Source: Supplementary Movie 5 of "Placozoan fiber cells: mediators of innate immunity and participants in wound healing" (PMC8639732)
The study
The authors use electron and light microscopy, in situ hybridization and microsurgery to ask what fiber cells, non-epithelial cells lying between the upper and lower epithelia of this flat, crawling marine animal, do. Part of the work examines how the animal responds to wounding.

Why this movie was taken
It follows one live animal (Grell strain) cut in half with a scalpel, in artificial seawater containing WGA-Alexa 647. Merged transmitted light (DIC, grey) and fluorescence, confocal microscope, 10X objective. Red is WGA-647, which makes the intact edge of the animal evident. Bright flashing spots are birefringent crystals in crystal cells, which flash as they change orientation in the polarized light and also help show the intact edge. Fiber cells are not specifically labelled. The animal moves and the stage was adjusted to keep it in view, so jumps in position can be stage moves. Single panel; printed clock in min:sec, 00:01 to 60:02; scale bar 100 µm.

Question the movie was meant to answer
What happens to the cut edge and to the animal's outline after cutting, and over what time course?

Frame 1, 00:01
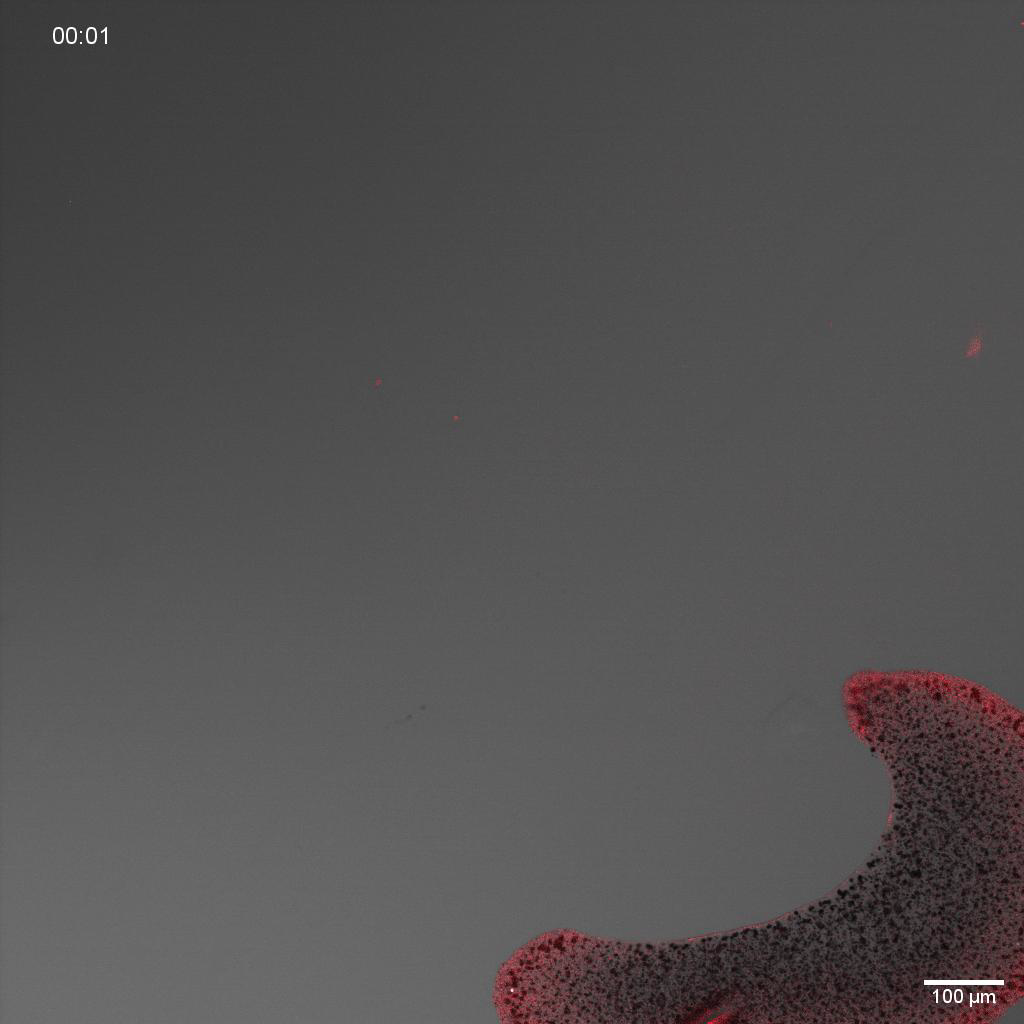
Trichoplax is a flat animal with no muscles, nerves or basal lamina. Its ciliated lower epithelium glides on mucus and digests algae, and a thin upper epithelium covers it. Between them, branched fiber cells contact one another and the other cell types. Crystal cells lie near the rim. The epithelial cells are joined by adherens junctions, and in other work the upper epithelium contracts quickly, so the sheet can change shape without muscle. Cutting the animal in half leaves one side where both epithelia end abruptly and the interior may be open to seawater. The experiment asks how that side is closed and how a half-animal regains a continuous rim and rounded outline.

At the first frame, the piece is a crescent with two kinds of edge. The convex side and both horns carry a broad WGA band, probably glycoconjugates and mucus at the native rim, and a crystal glints near one horn. The concave side has only a thin, patchy WGA line, with dark inclusion-bearing cells reaching almost to it, which identifies it as the cut. A straight blade should leave a straighter edge, so this smooth inward curve suggests the wound margin had already contracted before recording began. The delay after cutting is unknown, and bending of the whole piece could also contribute.

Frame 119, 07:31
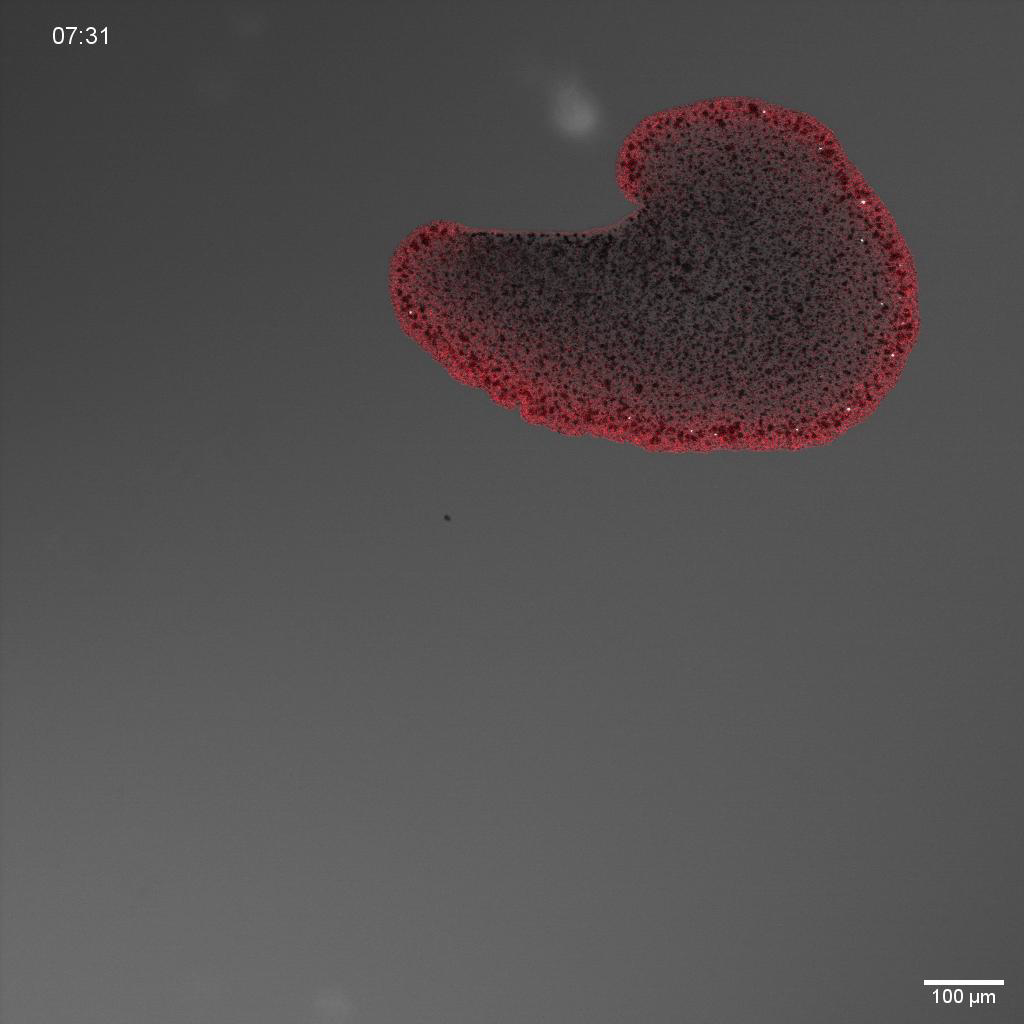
The half-animal is repeatedly bending and reopening around its wound, and the two sides have not yet fused. At 00:24, when the whole piece is in view, it is a crescent about 750 µm across with roughly 800 µm of WGA-poor cut margin. By 01:34 it had crumpled, and the native rim opposite the wound had folded into a deep cleft with intense WGA on both lips, which opened out by 01:57. The horns swung together by 03:52, pressing their WGA-rich native rims against each other and leaving the wound a narrow slit. At 04:18 the body was drawn out to about 950 µm, yet only about 300 µm of margin showed. The horns closed again over a slit by 05:10, and by 06:25 the cut side was a long edge of about 500 µm. At 07:31 the piece is hooked once more, with roughly 220–250 µm exposed. Such reversals suggest elastic stretch and folding, probably from epithelial contraction combined with ciliary traction pulling regions in different directions, rather than steady closure.

This weakens my earlier inference that the initial concavity reflected wound contraction; bending could explain much of it. The cut margin is smooth but still lacks the broad WGA band and crystal-cell row of the native rim, so rim organization has not returned. Whether the upper and lower epithelia have already sealed together there cannot be resolved.

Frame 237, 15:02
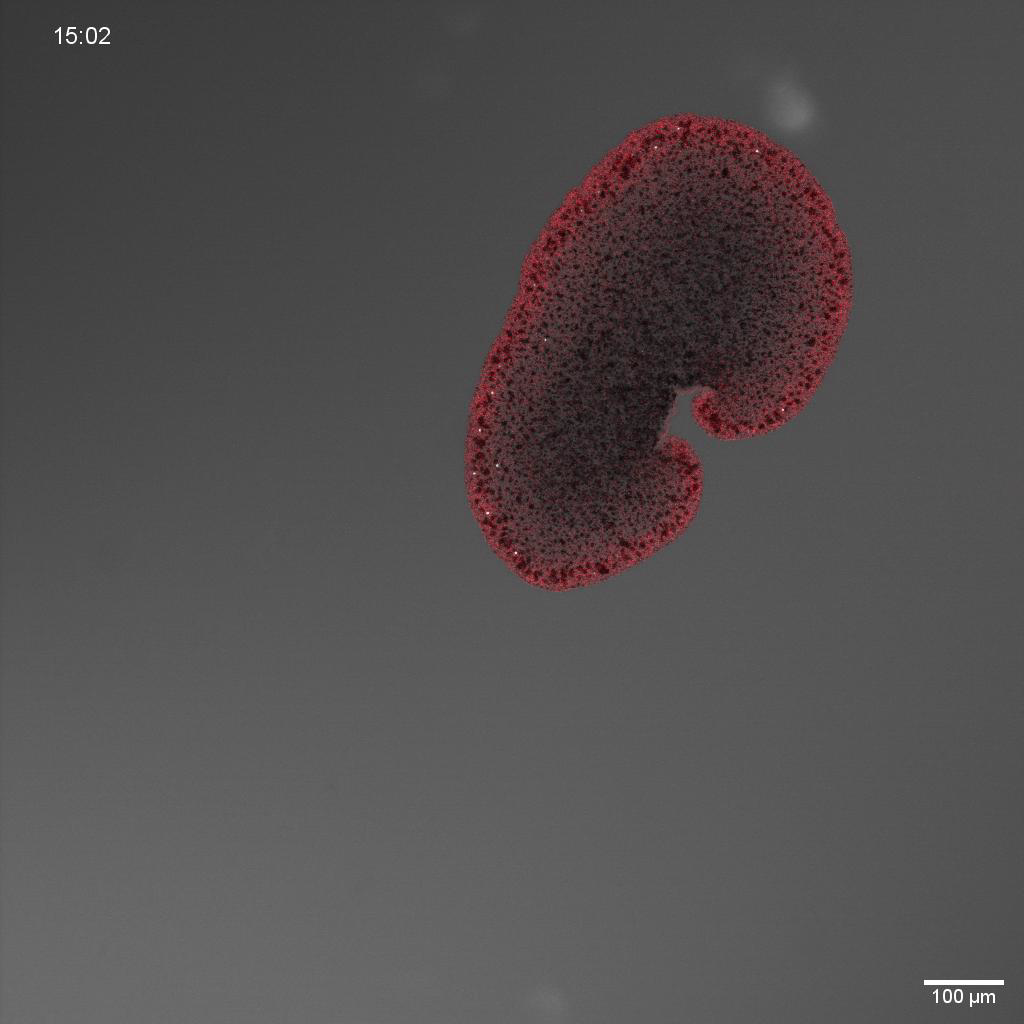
The half-animal keeps bending about its wound, and posture still dominates how much cut margin shows, although the margin may be starting to shorten. The horns met over a slit at 08:46, parted at 09:53, slid one over the other at 11:56 so that a WGA-rich native rim lay against blurred tissue of the other lobe, narrowed the gap again by 12:25 and reopened at 13:47. In the moderately open postures the WGA-poor margin spanned only about 110–140 µm. At 14:31, when one horn was drawn out, it was still about 180 µm, not far below the 220–250 µm at 07:31. It is roughly 100–130 µm now. The native rim, with its WGA band and crystal cells, makes up most of the outline, and the crescent has become a kidney shape.

Margin contraction, something like a purse string, could draw the horns together; in the cnidarian Clytia, epithelial wounds close by purse strings, cell crawling or both (PMC5735930). Epithelial or fiber cells might supply the force, but neither is labelled. Dark inclusion-bearing tissue looks denser beside the wound, consistent with compaction or thickening there, although folding could also darken it. The horns still separate after touching or overlapping, so contact has not produced a lasting seal.

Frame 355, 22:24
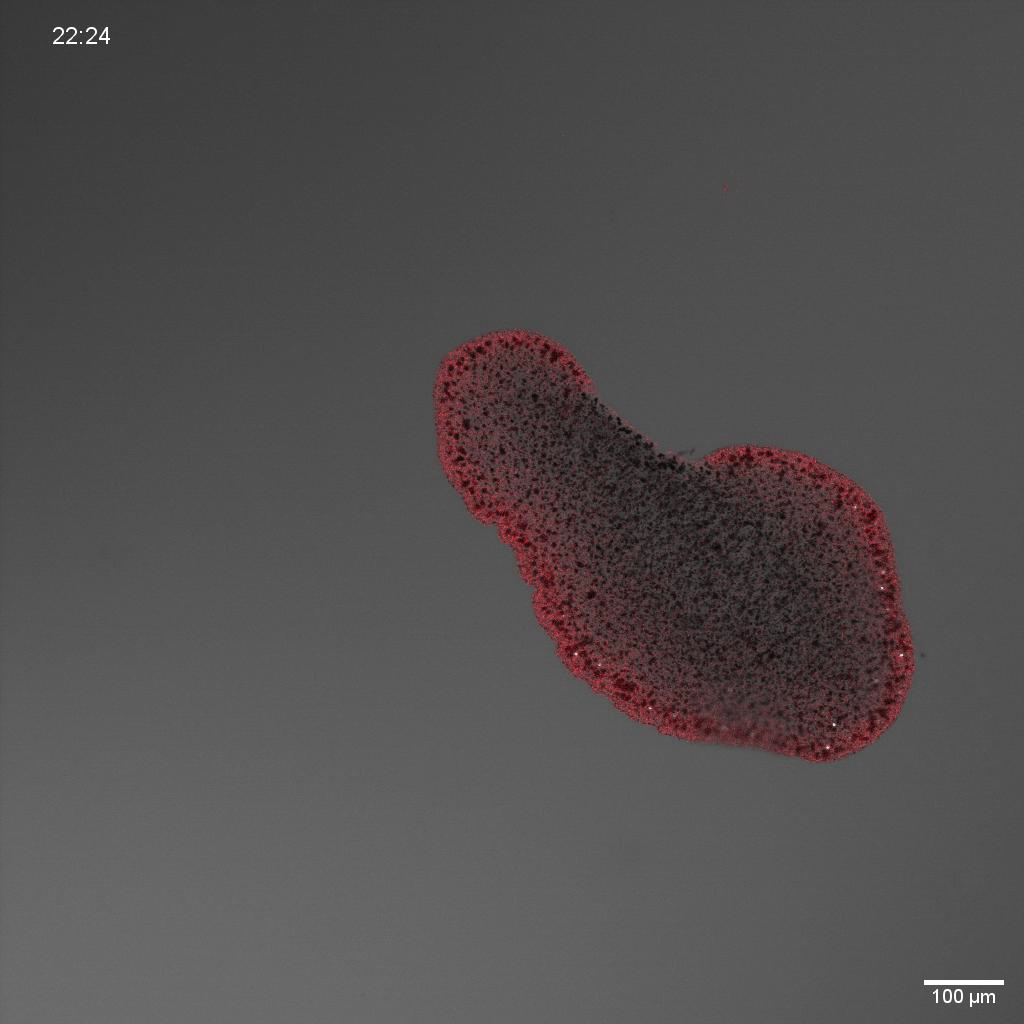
The half-animal goes on closing its wound by folding and reopening it by straightening, but the stretched margin is now shorter at a similar body length. At 17:45 the piece lay almost straight, about 700 µm long, with a WGA-poor margin of roughly 210–230 µm. The native rim opposite folded into a sharp WGA-bright cleft, as expected if that rim buckles under compression when the wound side lengthens. The margin opened again around 19:00, the horns closed over it by 19:29, and by 20:03 the outline was nearly round with a narrow cleft. At 22:24 the piece has straightened once more, to about 730 µm, but its margin spans only roughly 150–170 µm. Comparing these two straight postures favours some lasting shortening; the shorter lengths in bent postures before 17:45 were partly bending.

The margin stretches without visible tearing, so the tissue there is mechanically coherent, though this does not show that the two epithelia have joined. Dark inclusion-bearing bodies line the wound edge conspicuously whenever it is stretched. They may be cells gathering or interior cells exposed by the cut; in other work, lipophil cells with large granules begin about 100 µm inside the native edge (PMC6737977), so a cut would expose that zone. Their identity is unresolved. The margin still lacks a broad WGA band, so the native rim has not been restored there.

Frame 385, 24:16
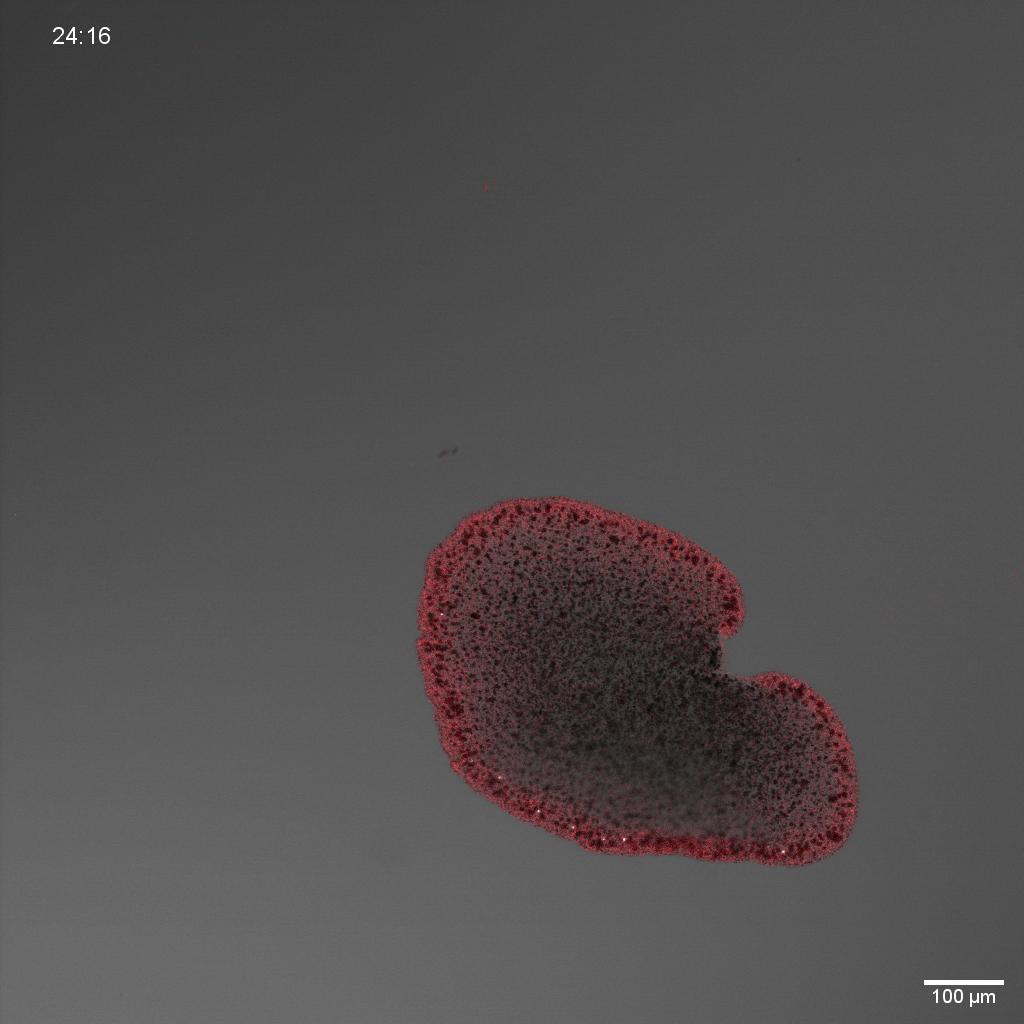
The half-animal recoils quickly from its stretched state. Its wound margin was about 165 µm at 22:24 and had shortened to a notch of roughly 70 µm by 22:47. It is about 80–90 µm now, with the horns apart and dark bodies packed at its base. Halving within seconds points to elastic recoil or active contraction rather than wound repair.

As the wound side shortened, the native rim opposite buckled inward, pinching the piece to a narrow waist by 23:01. The intense WGA there probably comes from rim layers folded over one another, because it was gone by 23:16. The piece also turned about a full circle by 24:01, probably driven by cilia on its lower epithelium, and this uneven traction may help bend so pliable a sheet.

The horns nearly closed over a slit at 23:16, then reopened, so they have not fused. The notch still lacks a broad WGA band; net shortening can be judged only when the animal next straightens.

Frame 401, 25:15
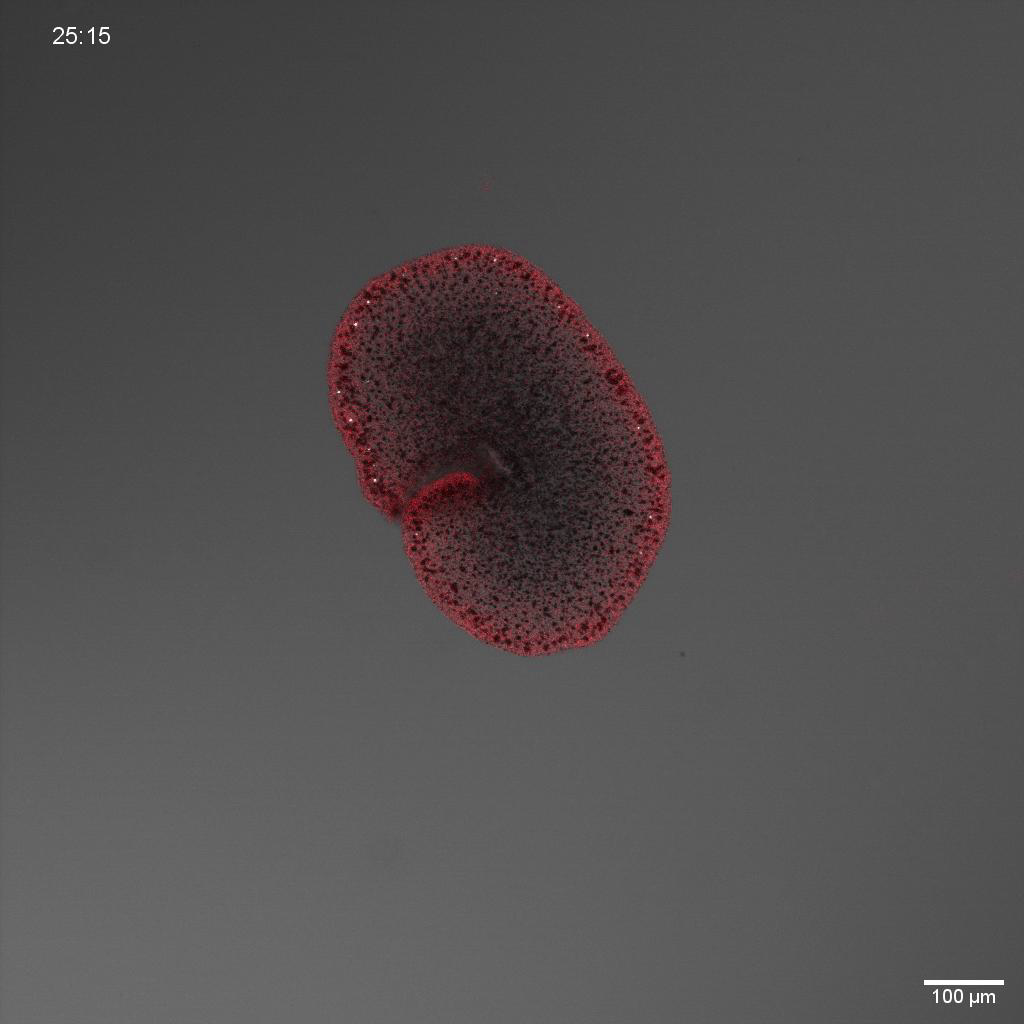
The half-animal goes through another cycle of closing and opening, and its horns slide past each other instead of just abutting, as they had briefly around 11:56. They met over a slit at 24:31, parted by 24:46, narrowed the cleft to a V at 25:01, and have now nearly shut it. One horn's native rim forms an intense WGA arc against blurred tissue of the other horn, so the two lobes probably overlap at different heights. The strong WGA there is therefore likely stacked or tilted rim, not new rim growing over the wound. A pale sliver persists at the inner end, perhaps a remaining gap or a fold.

The open posture at 24:46 partly answers the question left last time: the opposite native rim was scalloped again, yet the WGA-poor margin spanned only about 80–90 µm, against 150–170 µm at 22:24. That favours some lasting shortening, although the piece was less straight. Folding brings the rims together quickly, but overlap alone does not show that they have fused.

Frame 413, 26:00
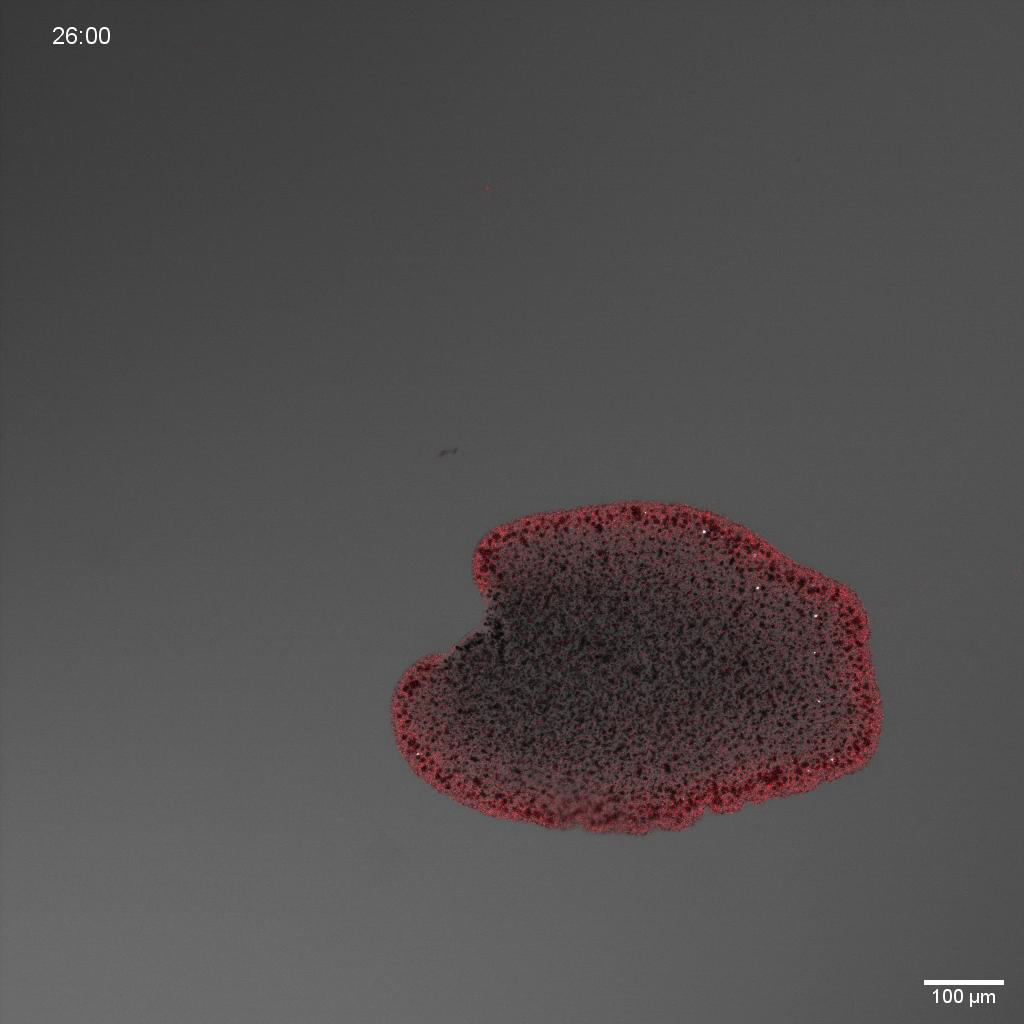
The half-animal's overlapping horns slide apart without adhering, and it goes through another fold while gliding over the substrate. By 25:23 the pale sliver in the cleft had become an open pocket, so it was probably a remaining gap. The piece had straightened by 25:30, then the horns nearly met again at 25:45 before reopening to a broad notch now. Debris stayed in place as the animal moved several hundred micrometres, so this was real gliding, presumably driven by lower-epithelial cilia.

The two sides trade strain. When the wound opened at 25:30, the opposite native rim folded into a deep cleft, which smoothed out by 25:45 as the wound side folded shut.

At 25:30 the WGA-poor margin spanned only about 80 µm despite being nearly straight, strengthening the case for some lasting shortening since 22:24. It is about 100 µm now, so it remains extensible. Dark bodies still line the margin and no broad WGA band has formed there; whether the epithelia have sealed remains unresolved.

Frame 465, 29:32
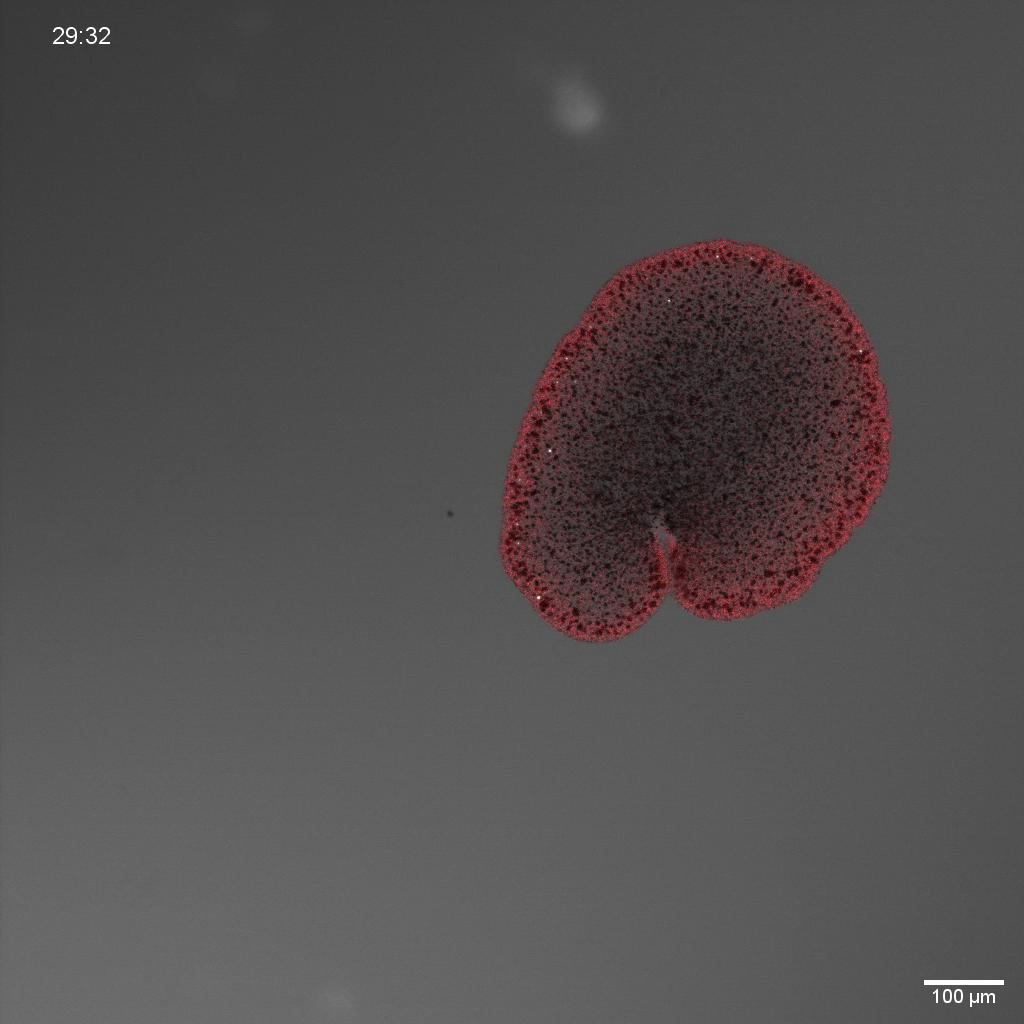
The half-animal now holds its wound gathered into the inner end of a cleft, and none of the postures seen since 26:00 stretches it back into a long arc. The horns swung together by 26:34, and the cleft narrowed and widened several times without fusing. At 29:32 it is almost shut again, about 90 µm deep, but most of that depth is lined by WGA-rich native rim turned inward. The WGA-poor wound surrounds only a pale pocket, roughly 25–30 µm across, against a margin of about 100 µm at 26:00. This is consistent with contraction of the margin, but the folded posture hides its true length.

Dark inclusion-bearing bodies form faint rows converging on the pocket, which may reflect tissue puckering under tension; the cells pulling there are not identified. The piece also turned, probably more than once since 27:07, presumably by ciliary traction, yet stayed compact. Its outline is nearly round except for the cleft, so shape recovery is running ahead of any demonstrated seal.

